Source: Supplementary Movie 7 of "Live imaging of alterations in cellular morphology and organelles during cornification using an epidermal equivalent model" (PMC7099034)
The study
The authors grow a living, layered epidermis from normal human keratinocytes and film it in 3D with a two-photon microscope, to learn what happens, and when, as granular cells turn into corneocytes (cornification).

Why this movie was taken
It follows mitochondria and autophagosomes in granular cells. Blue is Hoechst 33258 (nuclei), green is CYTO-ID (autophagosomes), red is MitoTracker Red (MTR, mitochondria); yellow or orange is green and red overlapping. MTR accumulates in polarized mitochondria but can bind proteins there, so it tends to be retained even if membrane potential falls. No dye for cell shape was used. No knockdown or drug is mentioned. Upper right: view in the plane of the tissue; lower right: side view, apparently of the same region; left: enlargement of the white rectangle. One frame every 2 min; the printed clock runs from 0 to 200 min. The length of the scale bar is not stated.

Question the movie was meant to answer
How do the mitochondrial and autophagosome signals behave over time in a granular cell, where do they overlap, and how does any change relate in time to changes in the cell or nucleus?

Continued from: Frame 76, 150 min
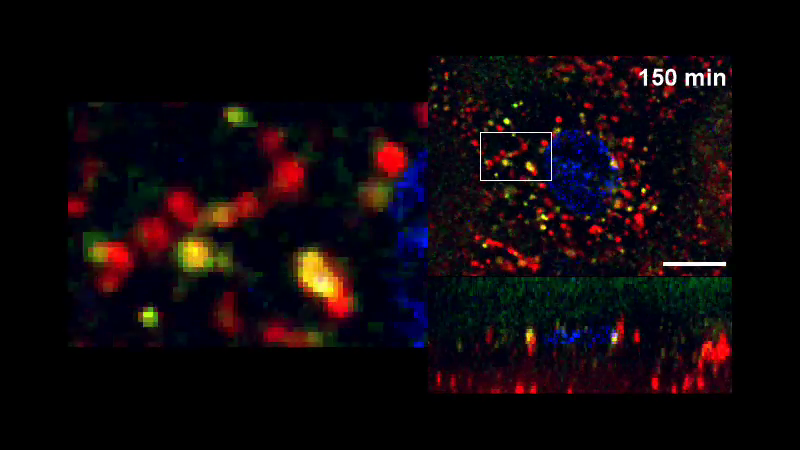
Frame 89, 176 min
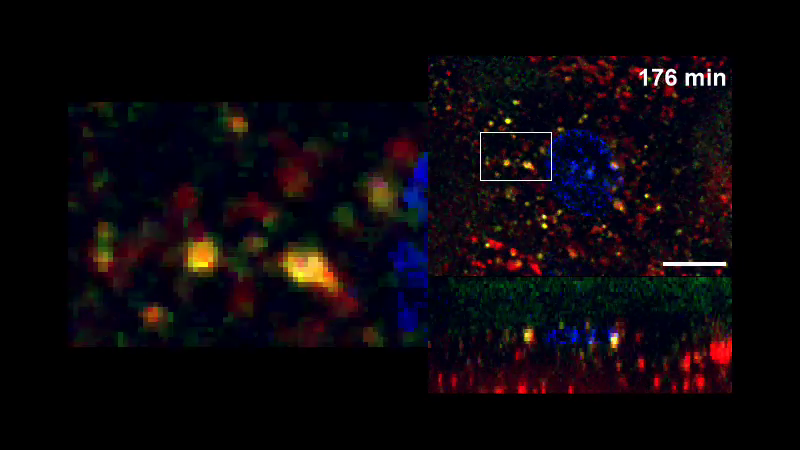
The granular cell may now be starting to dismantle its mitochondria. MitoTracker-only mitochondria stay bright until 168 min and weaken slightly by 172 min; about half of their signal area is gone on both flanks by 174 min and more than four-fifths by 176 min. The autophagic bodies remain bright, and the second-largest becomes poorer in CYTO-ID relative to MitoTracker from about 174 min. Earlier section shifts usually dimmed both dyes together; here the loss is selective. In the side view, mitochondria beside the nucleus also fade while deeper cells keep theirs, so a focus change is a weaker explanation, though later frames must show that the loss lasts.

The mitochondria fade roughly in place without gaining CYTO-ID coats, which argues against mass engulfment. Sudden depolarization or membrane damage releasing the dye is more likely, with protein-bound dye perhaps retained in autophagic bodies. Before this, the largest body only changed shape against its uncoated companion mitochondrion.

The nucleus stays flat and Hoechst-stained, but its interior looks sparser around brighter central foci, possibly early chromatin change. If the fading is real, mitochondrial failure precedes nuclear loss.

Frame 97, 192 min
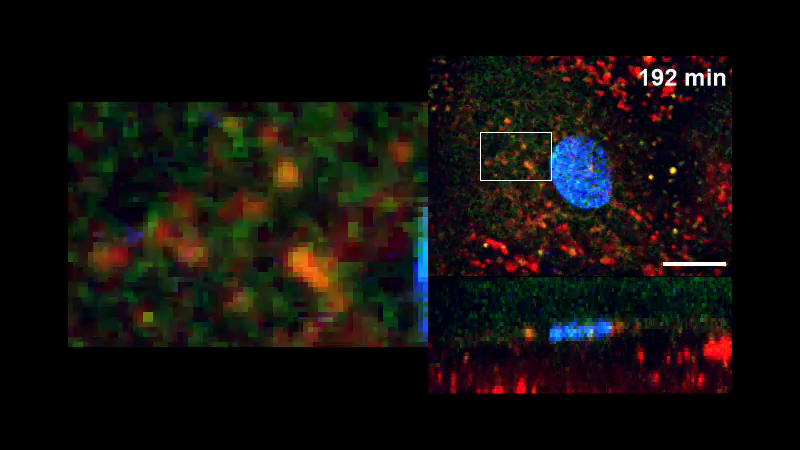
The granular cell has now entered cornification: mitochondrial loss lasts, and the nucleus, the autophagic bodies and then the height of the cell change within minutes. MitoTracker-only mitochondria stay dim while neighbouring cells keep theirs, supporting the 176 min reading over a focus shift. They gain no CYTO-ID coats, so mass mitophagy remains unlikely.

Hoechst begins to gather at the nuclear rim and in internal foci at 178 min, clearly so by 180 min, suggesting chromatin collapsing onto the envelope. The nucleus narrows and looks fuller in side view by 184 min. The rim brightens sharply at 186 min; at 188 min the whole nucleus is bright, tilted, about 40% smaller in area than at 176 min and about half as tall as at 184 min, its lower face lifted toward the cornified layer. Chromatin is probably condensing or binding more dye as barriers fail; DNA has not yet been cleared.

CYTO-ID falls relative to MitoTracker body by body: steadily in the second-largest, but only from 184 min in the largest. At 188 min diffuse signal from both dyes fills a thin slab level with the nucleus, and deeper mitochondria rise toward it, so the cell has probably flattened as its vesicles leaked or lost the conditions that retain dye. Mitochondrial failure thus precedes overt nuclear collapse and dye release into the cytoplasm.

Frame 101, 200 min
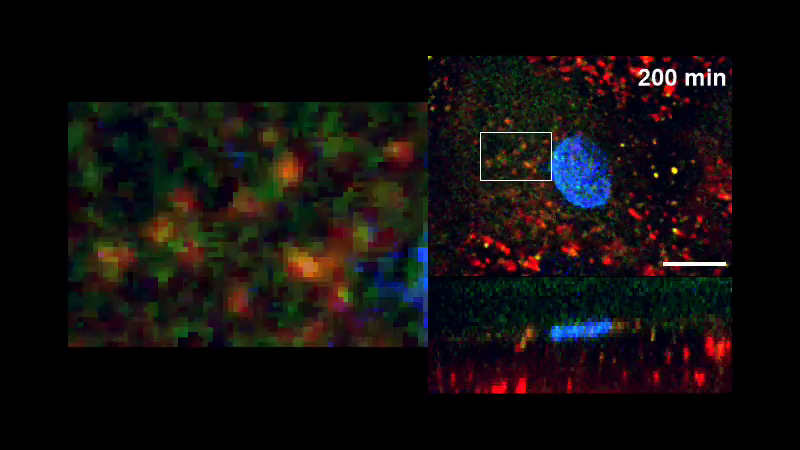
Cornification has started but is unfinished when the movie ends: the granular cell has lost most MitoTracker signal from its mitochondria, yet keeps its DNA and remnants of its autophagic bodies. The nucleus stays condensed and Hoechst-bright, thin and tilted as it has been since 188 min. One side of it dims further in this section while the other stays bright, so tilt explains this better than DNA loss. Faint Hoechst signal appears just outside it from 196 min, perhaps early leakage or merely the edge leaving focus.

The largest body fades but keeps both dyes, and smaller ones persist, so partial dye loss fits better than destruction of the bodies. Hoechst briefly coincides with several bodies at 194–196 min; similar flecks lay on the largest body before the nucleus changed, so this does not show DNA uptake. The diffuse cytoplasmic signal persists almost unchanged in its thin slab. MitoTracker-bright mitochondria appearing beside the cell probably belong to deeper neighbours rising into the section as this cell thins, not to recovery.

Overall, mitochondrial fading came first, without visible mass engulfment. Nuclear rim formation followed within minutes, then condensation and flattening together.

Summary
A granular keratinocyte beneath the cornified layer appears to hold its organelles in a long steady state, then dismantle them abruptly. From 0 to about 168 min, its flat nucleus keeps Hoechst-stained DNA. MitoTracker-only mitochondria sit among bodies carrying both MitoTracker and CYTO-ID, probably autophagic compartments holding mitochondrial material. Mitochondria bend, move and repeatedly touch these bodies without visibly gaining a lasting CYTO-ID coat. Transient dimming mostly reflected section shifts: the cornified-layer haze rose as the organelles dimmed.

Mitochondrial MitoTracker weakens by about 172 min, is about half gone at 174 min and more than four-fifths gone at 176 min on both flanks, while neighbouring cells keep theirs. Hoechst starts to gather at the nuclear rim at 178–180 min, brightens sharply at 186 min and fills a smaller, thinner nucleus at 188 min. CYTO-ID falls relative to MitoTracker from about 174 min in the second-largest autophagic body but only from 184 min in the largest. At 188 min both dyes spread through the cytoplasm, which now forms a thin slab level with the nucleus. At 200 min, the nucleus is condensed but not cleared, and faint dual-labelled remnants persist. Cornification has begun but is unfinished.

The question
The movie answers partly. The order is fairly clear: mitochondrial fading (172–176 min), nuclear rim formation (178–184 min), then nuclear brightening, dye release and flattening (186–188 min). CYTO-ID loss starts near the mitochondrial fading in one body and about 10 min later in another, so it has no single onset. A possible subtle chromatin change at 176 min leaves the gap before the first nuclear event uncertain. CYTO-ID overlaps MitoTracker in discrete bodies from 0 min, as at 30, 74 and 124 min, with no surge before the collapse. The haze and dual-labelled area decline slowly, probably partly through dye fading. Overlap fits ongoing mitophagy but cannot distinguish engulfment from close contact, and fading without new coats argues against mass capture. Without a shape dye, flattening is inferred from the side view: the nucleus's lower face lifts, the leaked dyes form a slab and deeper mitochondria rise. This is one cell, but a companion movie of another cell shows the same sequence: mitochondrial signal lost, Hoechst at the nuclear rim, then a small, bright, thin nucleus.

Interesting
First, mitochondria on both flanks fade almost together, suggesting a cell-wide trigger such as calcium rise, acidification or membrane permeabilization. In mouse skin, calcium in uppermost granular cells stays raised for about an hour before the cytoplasm rapidly acidifies (PMC10744242), and nuclear change follows within 3 min of the calcium signal falling (PMC5919969). Neither is reported here. Because MitoTracker can stay bound, depolarization alone may not explain the loss. I am fairly sure of the synchrony, not the cause. Calcium and pH sensors, TMRM and permeability-transition inhibitors could test it.

Second, nuclear Hoechst rises steeply as the nucleus loses about 40% of its area. This could mean chromatin compaction, greater dye access or both. The rise is clear; the mechanism is uncertain. Whole-volume Hoechst measurement with fluorescent histone H2B and an envelope marker would separate them.

Third, dual-labelled bodies persist for hours, contact mitochondria repeatedly and leave remnants after mitochondria fade. They may be slowly degrading autolysosomes or contact partners unrelated to capture. The mitophagy receptor NIX has been linked to mitochondrial fragmentation and removal in keratinocytes (PMC11506049), so earlier mitophagy may still prepare the mitochondria. I am confident of persistence, less so of identity. LC3 and LAMP1 reporters, mt-Keima and correlative electron microscopy could identify them; blocking autophagy would test whether they are needed for the final collapse.

